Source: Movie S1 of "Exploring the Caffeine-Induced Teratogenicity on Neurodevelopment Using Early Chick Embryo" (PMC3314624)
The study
The authors expose early chick embryos to several caffeine doses and compare them with saline-treated controls, examining the form of the neural tube, neural crest cell markers (HNK1, Pax7) and, in cultured embryonic brain cells, neurofilament-positive neurons.

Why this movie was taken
It is the reference for normal development, without caffeine. One live chick embryo, starting at stage HH7, was kept in a microscope incubator and filmed in bright field on an inverted microscope. There is no fluorescent marker; contrast is only light and dark in the tissue. Single panel, 136 frames, 352 by 168 pixels, with a printed label, "Neural tube formation". Images were taken every 3 min; if each frame is one time point, the movie covers about 6.7 h, but this is not stated. Related stills in the paper are given as 25, 30 and 35 h of incubation. No clock or scale bar is visible in the first and last frames.

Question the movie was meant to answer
How do the shape and position of the neural plate and its edges change over time in a normal embryo?

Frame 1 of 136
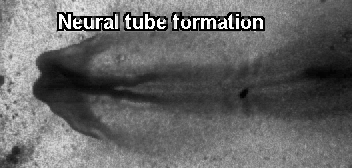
The neural plate of this chick embryo is rolling up into the tube that will become brain and spinal cord. The head lies at the blunt, notched end, and the axis runs back to a dense midline strip that is probably the node and primitive streak, where new axial tissue is still being laid down. From other work in chick, plate cells narrow and lengthen the plate by intercalating, and actomyosin constricts cell apices at hinge points, the median one anchored over the notochord. Surface ectoderm helps push the folds inward until they meet and fuse. The neural plate borders, carried on the fold crests, yield neural crest. This untreated embryo sets the normal course and timing against which caffeine is judged.

Closure is graded from head to tail. Thick, light-absorbing folds already lie close together behind the head, probably at future midbrain level, then diverge around a paler groove and fade into a flatter, open plate. Bright field cannot show whether they have touched or fused. The notch suggests that the foremost folds are still separate. The wings sweeping back from the head are probably head fold and forming foregut margins. Faint transverse bands beside the midline farther back may be the first somites, fitting HH7 or slightly later.

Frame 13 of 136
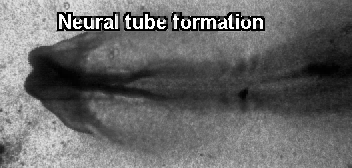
The neural folds are closing the last narrow slit between them just behind the probable midbrain, while the head is carried forward. The fine gap that lay between the closely apposed folds at the start has pinched shut, so the point where they part lies a little over half a somite length farther back. In other chick embryos the folds first meet at midbrain level and fuse from there in both directions like a zipper (PMC13680966), which fits. Fusion itself still cannot be resolved, and the notch between the foremost folds persists.

The head moves mostly in one short burst partway through rather than by steady growth. The somites are carried the same way about half as far and the node barely moves back, so the axis in front of the node lengthens by about 3%. Spots ahead of and beside the head move with it, so stretching or settling of the blastoderm in culture probably explains much of this, with cell intercalation and head fold outgrowth adding to it. The same stretch may help squeeze the slit.

The transverse bands are now sharper, about three on one side, supporting their identity as somites and placing this embryo nearer HH8 than HH7. I cannot tell whether a new one has formed.

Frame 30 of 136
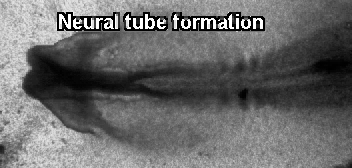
The neural folds keep coming together tailward, and the axis is now lengthening at both ends. The point where the folds part has moved back steadily toward the somites. Behind it, the groove is narrower and its walls can be followed farther back as distinct folds, so the plate there is probably bending before it closes. The anterior notch persists, so the foremost folds still look separate.

The dense node region, nearly still before, has retreated from the somites while the head tip advances only slightly. This fits node regression, which in chick leaves notochord and floor plate behind it. The tissue flanking the node has also narrowed, consistent with cells converging on the midline as the axis extends.

The inner margins of the head fold have shifted tailward more than the tip has advanced, so the foregut pocket is probably deepening. The somite bands hold position, and no added pair is clear.

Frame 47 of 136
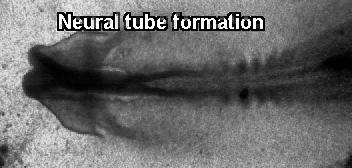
The embryo is now segmenting its paraxial mesoderm while the foregut deepens and the neural folds keep closing. Behind the earlier somite bands at least one further band has appeared on each side, with fainter ones after it. These are probably somites separating from the presomitic mesoderm as their cells become epithelial. Chick adds a pair roughly every 90 min, so in about 50 min (if every frame is a time point) some bands are probably existing boundaries gaining contrast.

The head tip has stalled, yet the paired foregut margins have moved steadily tailward along the neural folds. That strengthens the view that the pocket is deepening as its opening, the anterior intestinal portal, retreats.

The point where the folds part has crept tailward, and the groove behind it is narrower. The node keeps retreating from the nearly fixed older somites, so elongation is now mainly posterior. The anterior notch has not closed.

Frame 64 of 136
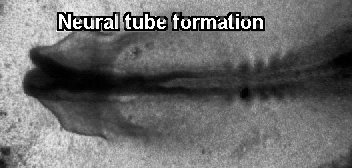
The future hindbrain folds are closing somewhat faster. The point where they part keeps its earlier slow pace through the first half of this interval, then quickens, and ends about one somite length farther back, leaving a longer, thicker run of apposed folds. The folds are also nearing each other along the whole groove, not only at that point: its width has fallen by roughly a sixth to a quarter well ahead of the parting point. Hinge bending and ectodermal push therefore probably act along the entire hindbrain, so the zip-like advance may partly mark where converging folds come within reach first. Fusion is still not visible, and the anterior notch remains open.

The foregut margins keep moving tailward beside the folds while the head tip holds or slips back slightly, so the pocket deepens by retreat of its portal rather than by forward head growth. The somites are better separated, about four on the clearer side counting the small front one, with a fifth only hinted behind them; epithelialisation probably sharpens them. The tissue flanking the midline behind them has narrowed further, as convergence would produce. The node has moved back to the edge of the field, so posterior elongation continues.

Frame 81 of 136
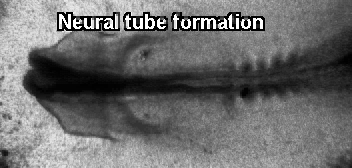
The neural folds of the future hindbrain slow briefly and then draw together faster. Their parting point hardly moves over the first half of this interval, then gains about half a somite length before its end. The groove between there and the somites thins to a narrow slit with nearly parallel walls, tightest toward the head, so much of the remaining brain-level plate seems already bent and awaiting contact, though fusion is unresolved. Live imaging of other chick embryos also found a pause in tailward zippering within the future hindbrain (PMC13680966); whether this is the same pause is a guess. At the head tip the notch loses about half its depth but stays open.

The foregut margins have become sharp, thick paired crescents, consistent with a defined anterior intestinal portal. In chick, endoderm and heart-forming mesoderm lie together at this rim, which may explain its thickness. Small spots just behind the crescents, perhaps clinging cells or yolk, move tailward with them at a roughly constant distance, so the tissue sheet itself probably slides past the nearly fixed somites, rather than the portal edge simply rolling through stationary tissue.

A fifth somite has become distinct on the clearer side, counting the small front one, and the node is leaving view as it regresses.

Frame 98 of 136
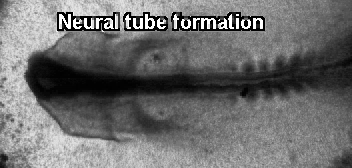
The foremost neural folds are now meeting at the front of the future forebrain. The notch that had persisted since the start turns shallow and is gone about two-thirds of the way through the interval, leaving a smooth, blunt head tip. Fold bending and pressure from surface ectoderm probably bring the two lobes together. A paler wedge remains just behind the rim but loses about a third of its contrast as the notch disappears, so thicker tissue probably now lies over it. It could be a forebrain cavity or a still-open anterior neuropore. The lobes could also have tilted out of the image plane, so the lost notch shows apposition in outline, not proven fusion.

Farther back, closure speeds up markedly. The parting point advances by nearly two somite lengths, its fastest stretch so far, and the remaining groove is a thin slit that continues between the first somites, so trunk-level plate is now strongly bent too.

The foregut crescents and the spots behind them again move tailward together, supporting sliding of the whole sheet, and the paired spots come slightly nearer to each other. The first somites barely shift; a sixth is only hinted behind the fifth.

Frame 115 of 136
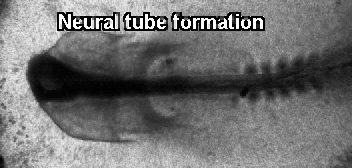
The last open stretch of the neural folds ahead of the trunk, from hindbrain to the first somites, now comes together along its length at nearly the same time. Its slit, close to four somite lengths long, fades into a narrow dark cord within about ten frames, roughly half an hour, instead of being consumed steadily from the head end; a midline line persists longer between the somites. In other chick embryos spinal folds touch at several points almost together and the gaps between them close in 20-30 min, called buttoning, whereas cranial folds zip (PMC13680966). This fits that switch, but separate contact points and fusion are not resolved.

The two sides of the foregut and heart-forming region converge on the midline as they slide tailward. The paired spots behind the crescents come about a sixth closer together, and the arcs tighten around them. The chick portal moves tailward as it forms foregut (PMC5007377), and blocking contraction before the heart tube stage can leave the heart primordia paired (PMC4129494). Contracting portal endoderm probably operates here, though no heart tube is visible.

The forebrain now bulges sideways, with a clearer step where it narrows behind, probably the start of optic vesicle outgrowth. Its pale centre hardly changes, so it does not settle whether the neuropore has closed. A sixth somite, counting the small front one, has become distinct on the clearer side, so segmentation continues tailward.

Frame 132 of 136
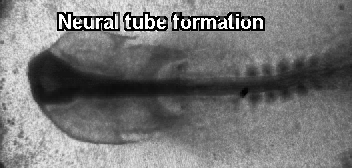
The forebrain is widening while the rest of the brain-level neural folds form a continuous cord. The head tip stays put, but the forebrain broadens by roughly a tenth behind its front and its step down to the narrower midbrain sharpens on both sides. This supports early optic vesicle outgrowth, in which side walls evaginate after the folds meet. The pale centre remains, so neuropore closure is still unproven.

The paired foregut and heart-forming tissues keep sliding tailward at a steady pace. Their spots nearly keep pace with the crescents and come about a seventh closer together again, strengthening the case for midline convergence, probably driven by contracting portal endoderm. No heart tube is visible.

Between the crescents and the somites the cord stays uniform, and the line that had persisted between the first somites is now nearly lost too, consistent with apposition spreading into the trunk, though a mid-interval contrast shift limits confidence. The six somites on the clearer side barely move, and no seventh is certain.

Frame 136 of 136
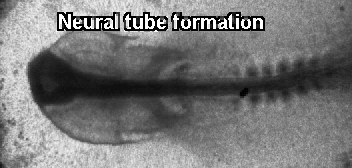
The neural tube hardly changes shape over these last few frames, which would be about 12 min if each frame is a time point. The forebrain stays broad with its clear step to the midbrain, and the folds behind it remain a continuous cord as far as the somites. Early optic outgrowth and trunk fold apposition are therefore too slow to register here. The pale forebrain centre persists, so anterior neuropore closure remains unproven to the end.

The foregut rim and its paired spots edge tailward, at the limit of what can be resolved, while the somites stay fixed. No heart tube is visible.

Overall, this untreated embryo has gone from diverging folds to apposed brain-level folds, with closure spreading tailward at a quickening pace and the foremost folds meeting late. Distinct somites rise from three to six on the clearer side. In other cultured chick embryos somites up to the fifth form about every 75 min and later ones about every 90 min (PMC11025740), which predicts about five new pairs in 6.7 h rather than three. Segmentation may have been slower here, faint clefts may have been missed, or the assumed timing may be wrong.

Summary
In this untreated chick embryo, the flat neural plate becomes a tube-like cord, while foregut, somites and trunk axis develop alongside it. Other work attributes closure to apical constriction, convergent extension and ectodermal push; these forces are not visible here. Times assume 3 min per frame.

At the start, the folds are already close at probable midbrain level and diverge behind it. An early burst stretches the axis and carries the whole blastoderm forward, which may partly reflect settling in culture. By frame 30 (about 1.5 h) the parting point has moved tailward and the node is regressing. The point advances about one somite length per 1.5 h at first, quickens before frame 64 (3.2 h), slows briefly, and by frame 81 (4 h) only a narrow slit remains ahead of the somites. It then moves about three times faster than at first, and the rest of the slit up to the first somites fades almost together around frames 97 to 107 (about 5 h). The foremost folds meet in outline around frame 92 (4.6 h), and the forebrain widens after frame 98, probably into optic vesicles. Meanwhile the foregut rim slides tailward and its sides converge, while distinct somites increase from about three to six on the clearer side.

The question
The movie answers this partly. The plate's edges move toward the midline along the whole groove, earliest near the head: close together but diverging behind the head (frame 1), apposed over a longer stretch (frame 30), nearly parallel along a slit (frame 81), and indistinguishable within one cord up to the somites (frames 115 and 136). The anterior notch loses half its depth by frame 81 and is gone by frame 98. Shape and position in outline are therefore clear. Bright field from one face cannot show fold height, hinge points, lumen, fusion or neural crest, and anterior neuropore closure remains unproven. One embryo gives no measure of normal variation.

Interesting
1. The paired spots behind the foregut rim approach each other by a little over a third between frames 81 and 136 while moving tailward. This could reflect endoderm contraction bringing the heart primordia together; blocking contraction can leave these unfused (PMC4129494). I am confident of the movement, less so of the cause or of which layer carries the spots. Labelling endoderm and cardiac mesoderm, then locally inhibiting myosin, would test it.

2. Closure changes from a slow tailward advance to a nearly simultaneous loss of the last slit, close to four somite lengths long, in about half an hour. This resembles the reported switch from cranial zippering to spinal buttoning in chick (PMC13680966). A slit already near the resolution limit could also seem to vanish all at once, so my confidence is moderate. Optical sectioning with membrane labels, measuring fold gap and contact over time, would test it.

3. Closure advances far while about three somites become newly distinct, against about five expected from early chick somite timing (PMC11025740). Segmentation may slow in culture independently of neurulation, but missed faint clefts or wrong timing could explain it. My confidence is low. Timestamped culture with a segmentation-clock reporter, compared with embryos in ovo, would test it.

